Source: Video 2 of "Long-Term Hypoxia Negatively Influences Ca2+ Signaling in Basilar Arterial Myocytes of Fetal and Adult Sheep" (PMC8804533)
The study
The authors image calcium in smooth muscle cells (myocytes) within the wall of basilar arteries from near-term fetal and adult sheep kept at low altitude or at 3,801 m for over 100 days. Strips are filmed in normal solution or in 30 mM potassium, which depolarizes the cells.

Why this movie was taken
It is an example full-frame recording of calcium activity in the arterial wall. A strip pinned flat (en face) is loaded with Fluo-4 (grey scale, brighter when cytosolic calcium rises) and imaged by confocal microscopy (63x, optical section 5.4 µm), focused just below the internal elastic lamina, which is autofluorescent. Myocytes are spindle shaped and closely packed. Single panel; it opens on a university logo card. Arrows mark two regions of interest, ROI 34 and ROI 55. Recordings were 300 frames at about 0.78 s each (234 s); no clock is printed and the movie's playback timing is not stated. Scale bar 10 µm. The animal's age, altitude group and bathing solution are not stated for this movie.

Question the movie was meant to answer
What calcium activity, if any, occurs in the myocytes, where, and with what time course?

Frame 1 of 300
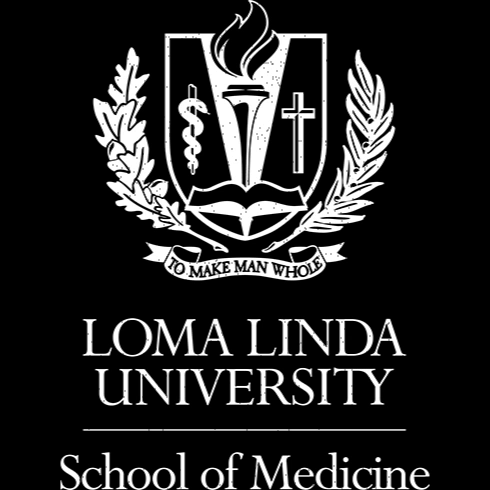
The basilar artery carries blood along the brainstem, and smooth muscle cells in its wall set its diameter by contracting or relaxing. These spindle-shaped myocytes lie packed beneath the internal elastic lamina, the elastic sheet separating them from the endothelium. From work on arterial muscle generally, cytosolic calcium rises when voltage-gated L-type channels in the plasma membrane admit calcium, or when IP3 or ryanodine receptors release it from the sarcoplasmic reticulum. A cell-wide rise, such as a wave or oscillation, activates myosin light chain kinase through calmodulin and promotes contraction. A brief ryanodine-receptor spark can do the opposite, opening BK potassium channels that hyperpolarize the membrane. Where calcium rises, and for how long, therefore matters as much as how much.

Fluo-4 brightens as it binds calcium, so the recording can show which myocytes are active, whether events stay local or sweep a cell, and whether neighbours fire together. At about 0.78 s per frame, waves can be followed, but a spark lasting tens of milliseconds would be caught in one frame at most.

The state of the artery is still unknown: this frame is only the university title card, with no tissue in view, so resting calcium and any activity must be judged from later frames.

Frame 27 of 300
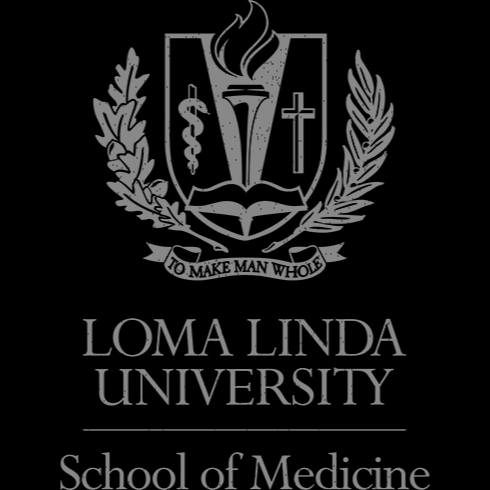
The artery's myocytes are still out of view, so nothing can yet be said about their resting calcium or their activity. Only the title card is on screen, and its steady dimming is an editing fade, not a fall in Fluo-4 signal.

The card does affect how later kinetics should be read. It takes up at least the first 27 of the movie's 300 frames, so these frames probably do not match the 300 recorded ones one for one. The 0.78 s interval I gave earlier belongs to the original recording and cannot safely be used to time calcium events by movie frame number. The order of events, their spread along a myocyte and whether neighbours fire together should still be readable, but durations in seconds will be uncertain.

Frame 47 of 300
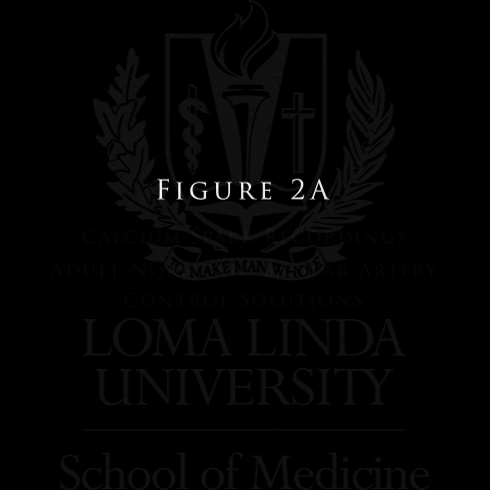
The artery's myocytes are not yet in view, but a faint title now emerging appears to identify them as adult basilar artery in control solution, with a partly hidden word that is probably "normoxic" (low altitude). If so, these cells are not being depolarized by 30 mM potassium. A flat strip also lacks the intraluminal pressure that depolarizes myocytes in an intact artery, so L-type calcium entry is probably modest, and any activity would be largely spontaneous. Spontaneous store release without high potassium is plausible: in strips of fetal sheep middle cerebral artery, low-altitude myocytes already produced calcium sparks in control solution, and 30 mM potassium made them more frequent in a ryanodine-sensitive way (PMC11573761).

The title also seems to call these calcium spark recordings. That is the authors' classification, not yet something the movie shows: an event that lasts several recorded frames or travels along a myocyte would look more like a wave than a classical spark.

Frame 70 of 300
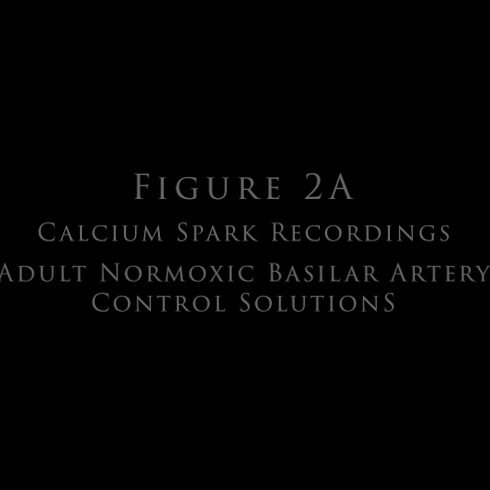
The artery's myocytes have still not appeared, so their calcium remains unobserved, but the title is now fully legible and settles what the earlier note could only suggest: this is adult, normoxic basilar artery in control solution. The cells therefore come from a low-altitude animal and are not depolarized by 30 mM potassium, so whatever they do next serves as the baseline for comparing age, altitude and depolarization.

In such unstimulated myocytes, activity would probably appear as scattered, asynchronous events in individual cells, fed by sarcoplasmic reticulum release and whatever calcium leaks in to refill it. Many neighbours brightening together would instead point to shared electrical activity, through gap junctions and L-type channels, or to tissue movement. A silent field would also be informative, since resting myocytes may release calcium only rarely. The title is fading, so tissue should follow.

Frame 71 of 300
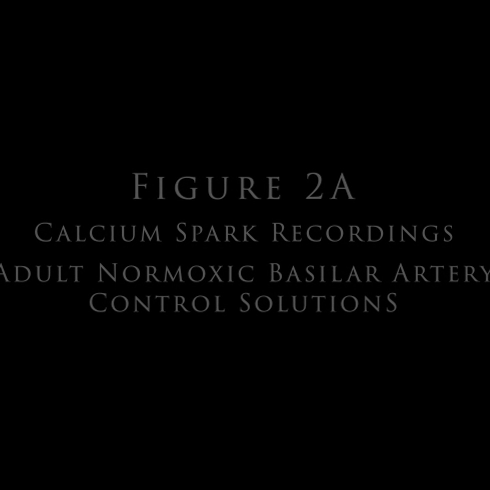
The artery's myocytes are still out of view, so this interval says nothing about their calcium. Only the title changed, dimming further in the fade already noted, and the labelled condition remains adult, normoxic artery in control solution.

One caution carries over to the first tissue frames. If the recording fades in as the title fades out, every myocyte and the autofluorescent elastic lamina would brighten together, which could be mistaken for a synchronous calcium rise. The lamina is a useful internal check, because its brightness does not depend on Fluo-4 binding calcium. A real event should raise the signal in a myocyte, or part of one, while the lamina and quiet neighbours hold steady. Resting calcium should therefore be judged only once the whole field has stabilised.

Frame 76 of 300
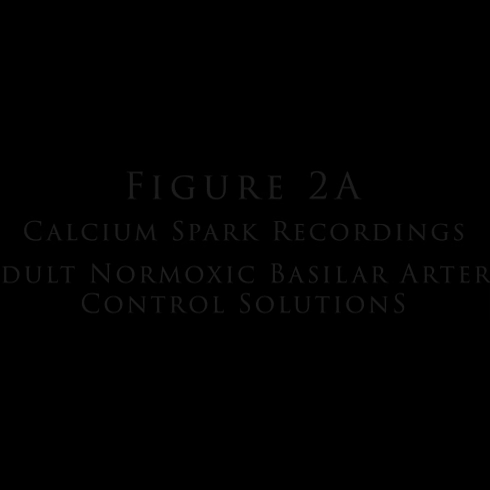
The artery's myocytes are still not in view, so this interval adds nothing about their calcium. The title has almost faded out, and no cell outlines or elastic lamina show behind it even when the frame is strongly brightened. The dark field therefore means that no tissue is being shown, not that resting myocytes hold too little calcium to light up Fluo-4. In arterial myocytes generally, resting cytosolic calcium is around 100 nM, which usually leaves enough dye fluorescence to make quiet cells faintly visible.

Because the title is fading to black rather than blending into tissue, the caution about a fade-in mimicking a synchronous calcium rise still stands for the first tissue frames.

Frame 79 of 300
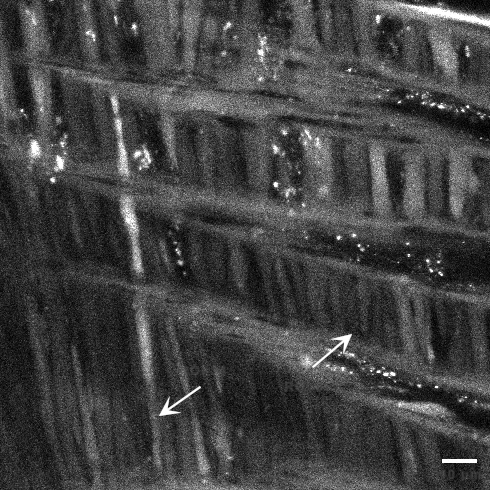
The artery wall is now in view. Its myocytes are closely packed, slender spindles lying side by side, most of them dim but visible, as expected for resting calcium with Fluo-4 loaded. One myocyte, or several joined end to end, stands out: it is brighter than its neighbours for tens of micrometres, fading toward the stretch marked by one arrow. That could be a calcium wave caught partway along the cell, fed by sarcoplasmic reticulum release, but heavier dye loading or a better position in the optical section would look the same. Later frames must show whether it decays or moves. The myocytes at the other arrow are dim.

The broad bands crossing the myocytes are probably folds of the internal elastic lamina dipping into focus, and give a brightness reference. The clustered bright specks, many in dark pockets, may be dye trapped in organelles or autofluorescent granules; one frame cannot establish them as sparks.

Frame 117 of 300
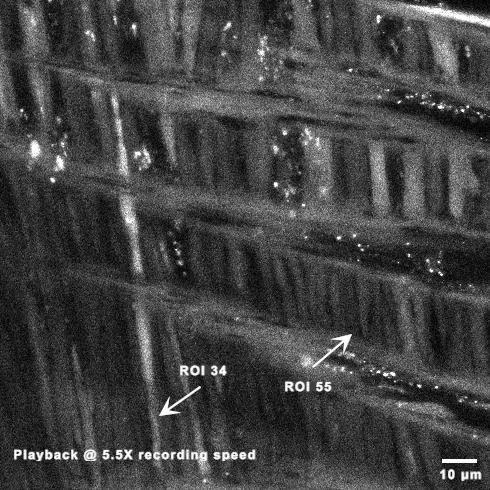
The myocyte at ROI 34 produces two brief, local calcium rises at one spot, at frames 86 and 111. Fluo-4 signal at the arrow tip climbs by about 60% and then 100% over 6 to 7 µm, and is largely back in the next recorded image. The lamina and most neighbours hold steady, which argues against movement or a focus shift. Such confined events probably reflect a cluster of sarcoplasmic reticulum channels opening, with calcium then diffusing away, pumped back or extruded. Ryanodine and IP3 receptors cannot be told apart here.

The brighter stretch farther along this line of cells stays bright throughout, so my suggestion of a travelling wave was probably wrong; dye loading, focal position or sustained high calcium fits better. Other myocytes are active out of step: one about 10 µm from ROI 55 stays raised, with several peaks, from 93 to about 115, ROI 55's own cell brightens faintly near 97 and 110, and a patch in a myocyte beside ROI 34 waxes from 101.

Playback is stated as 5.5 times recording speed, and three of every ten tissue frames repeat the one before. If every recorded image is shown, each movie frame is about 0.55 s, so the two ROI 34 events are some 14 s apart.

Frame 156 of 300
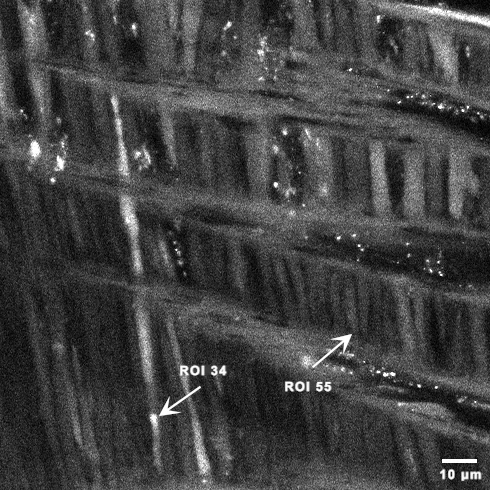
The myocyte at ROI 34 releases calcium twice more at the site that fired at frames 86 and 111. It flashes at 129, over about 5 µm, and at 156, when the signal more than doubles over about 4 µm with a weaker glow along the adjoining stretch. Each flash fills a single recorded image. The return to one spot after roughly 10 to 15 s suggests a fixed cluster of sarcoplasmic reticulum channels, probably ryanodine receptors, that fires after store refilling or channel recovery. At this size and brevity the events look spark-like, though an IP3-receptor puff remains possible.

The myocyte at ROI 55 also fires, at 136: a spot about 5 by 3 µm beside the arrow tip appears for one recorded image. From 150 a longer stretch of that cell stays modestly raised, so one myocyte can show both a flash and a slower rise.

If these were sparks beneath the plasma membrane, they could activate BK channels and favour relaxation, but membrane potential is not measured here. A fainter focus at 156 in a myocyte tens of micrometres from ROI 34 had already flashed at 147, so the coincidence with ROI 34 is probably chance. The immediate neighbour of ROI 34 brightens more gradually along its length, and the lamina changes little.

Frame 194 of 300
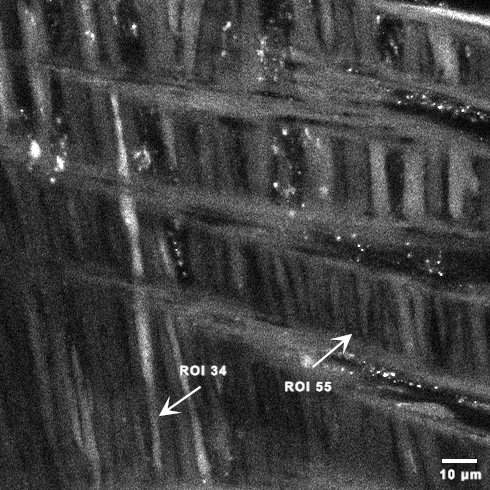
The myocyte at ROI 55 now releases calcium twice in quick succession. A spot about 5 µm long appears at frame 186, and a brighter one, about 3 µm across, appears at almost the same place at 190, some 2 s later. Each fills one recorded image, with no spread along the cell. A repeat this soon suggests the first release did not exhaust the local store or inactivate all the channels there. Before them, the slower rise in this cell subsided by about 170.

At ROI 34 the focus of 156 is gone in the next recorded image. At 170 that cell brightens weakly over about 11 µm, again for one image; closely spaced clusters may have opened together, or calcium from one may have spread. Closure of the channels, diffusion, SERCA and plasma-membrane transport probably clear each event.

Other myocytes act separately. The distant focus returns at 173, so it is a recurring site, and a cell about 22 µm from ROI 55 stays raised along nearly 20 µm from 180 to 187, about 4 s. The immediate neighbour of ROI 34 sinks back, apart from a brief flash at 191, which weakens my earlier suggestion of gradual activation. Activity at baseline is therefore scattered and brief, and not confined to the marked cells.

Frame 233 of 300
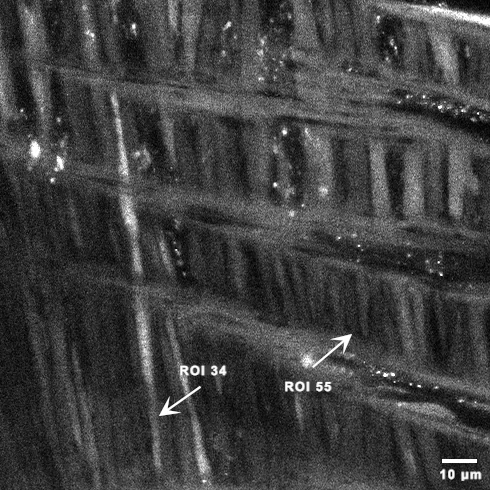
The myocyte at ROI 34 enters a more active spell. After about 18 s without a flash it fires strongly at frame 203, almost doubling its signal over about 4 µm at the arrow tip, then brightens again at 209, 213, 217 and 223, only 2 to 3 s apart. The rises at 217 and 223 return to the tip, whereas those at 209 and 213 centre about 5 µm farther along the cell. Two neighbouring clusters of sarcoplasmic reticulum channels therefore probably take turns. Calcium along the stretch stays slightly raised between flashes, which could make further openings more likely or simply reflect incomplete clearance. The lamina changes little over these few seconds.

Elsewhere, a patch in a myocyte several cells from ROI 34 peaks near 209 and fades by about 220, out of step with the flashes. A streak in a myocyte across the lamina fold from ROI 55 rises within about 2 s at 227 to 230, over roughly 10 µm, and is still at its plateau at 233. It outlasts the ROI 34 flashes several-fold, so it looks like a longer release or entry event, not a spark. ROI 55 itself is quiet in this interval. The cells still show no sign of coordinated firing.

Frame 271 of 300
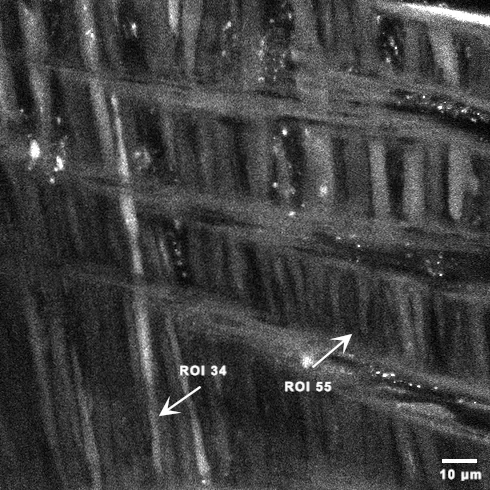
One myocyte shows how a local release and a cell-wide rise can combine. Its signal lifts faintly along 10 to 15 µm from frame 259, a bright spot flashes near one end at 261, and the whole stretch peaks at 264 before fading by about 269, roughly 5 s in all. In rat retinal arterioles, sparks can summate into such prolonged rises (PMC2638024); something similar may happen here, although the diffuse rise starts before the visible flash. The same cell had shorter rises earlier, so this is a recurring behaviour.

A myocyte beside the upper end of the persistently bright line behaves differently. Its calcium climbs slowly from about 260 and more steeply at 270 to 271, over at least 40 µm on both sides of a lamina fold. The visible parts climb nearly together, with no front sweeping along the cell, which fits calcium entry or synchronous release better than a travelling wave. The adjoining bright cell holds steady. A rise this wide could favour contraction, but no shortening is visible.

ROI 55 flashes once more, at 234, and ROI 34 at 263, with a weaker rise at its second site at 250. The streak across the fold from ROI 55 faded by about 241. Activity thus ranges from one-image flashes to most of a cell, without coordination between cells.

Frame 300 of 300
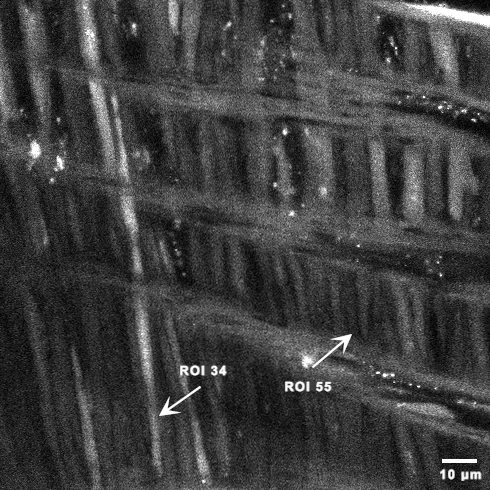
The myocyte beside the upper end of the persistently bright line keeps its calcium high instead of clearing it. The rise strengthens on both sides of the lamina fold until about frame 280, more than doubling the signal below the fold, then holds for some 10 s. By 300 the part below the fold has slipped slightly while the part above still edges up. All visible parts climbed nearly together, so a sustained, cell-wide rise through prolonged calcium entry, or repeated store release outpacing SERCA and membrane extrusion, fits better than a single wave. The adjoining bright cell barely changes, so a field-wide focus shift is unlikely, though slight movement of this cell into focus is possible. No shortening is evident.

ROI 34 fires again at 274, over about 7 µm for one recorded image, and ROI 55 brightens weakly at 294. A myocyte near the dark pockets rises from about 281 over roughly 20 µm, peaks near 285 and partly subsides, and a streak in a myocyte several cells from ROI 34 fades. The cell that combined flash and cell-wide rise near 261 begins to brighten again in the last image.

The recording thus ends with adult myocytes acting independently at baseline: recurrent one-image flashes at ROIs 34 and 55, several slower rises elsewhere, and one sustained cell-wide rise, without coordinated firing.

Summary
Basilar artery myocytes set vessel diameter partly through calcium: cell-wide rises generally promote contraction, while local sparks can activate BK channels and favour relaxation. The titles identify this tissue as adult, normoxic artery in control solution; it appears at frame 79. Both marked cells release calcium repeatedly. ROI 34 flashes at frames 86, 111, 129, 156 and 203, weakly at 170, in a cluster at 209–223, and again at 250, 263 and 274. ROI 55 flashes at 136, 186, 190 and 234. Each flash covers about 3–11 µm and mostly fills one recorded image, probably sarcoplasmic reticulum release cleared by diffusion, reuptake and extrusion. At least ten myocytes are active, some with rises lasting several seconds. One beside the persistently bright line brightens over at least 40 µm from about 260, plateaus near 280 and stays bright at 300. Firing is not coordinated. If every recorded image is shown, each movie frame is about 0.55 s and the tissue section about 120 s.

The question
Largely answered. Unstimulated adult myocytes show asynchronous activity of three kinds: one-image flashes at fixed sites (ROIs 34 and 55), rises of a few seconds over 10–20 µm (a streak at 227–240; another cell at 259–269), and one sustained rise along most of a cell's visible length. ROI 34's gaps run from about 2 to 18 s. The same laboratory treats brief subcellular events as sparks and uniform 6–40 s rises as oscillations in fetal sheep cerebral artery (PMC11573761), so the title's "sparks" fits the flashes. At 0.78 s per image, however, spark kinetics cannot be resolved, and several events are wider than a point source. In the companion movie of adult normoxic artery in 30 mM potassium, far more of the field shows large rises, which fits depolarization driving activity, though these are single strips. Channel identity and effect on tone are not shown.

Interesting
1. ROI 34 switches from flashes mostly 8–18 s apart to a cluster 2–3 s apart, alternating between two spots about 5 µm apart. Neighbouring release clusters may influence each other when local calcium or store load is raised. The timing and sites are fairly certain; the coupling is a guess. Fast line scans with ryanodine or IP3-receptor blockers would test it.

2. One myocyte flashes at one end (261) during a cell-wide rise of about 5 s, whereas another climbs nearly together along its length and holds. The first may be sparks summing, as in rat retinal arterioles (PMC2638024); the second may be sustained entry, weak coupling or early injury. The brightenings are clear, their causes uncertain. An L-type blocker, a viability dye and ratiometric imaging would help separate these.

3. Many bright specks in the dark pockets fade smoothly, while some lamina folds dim by about 15% and another brightens by a similar amount. Bleaching plus a slow change in focus or tilt probably contributes, so slow trends in single cells deserve caution; the one-image flashes do not depend on it. The specks may be granules or dye-filled organelles, but their identity is a guess. Z-stacks, unloaded controls and endothelial and lysosomal markers would test this.

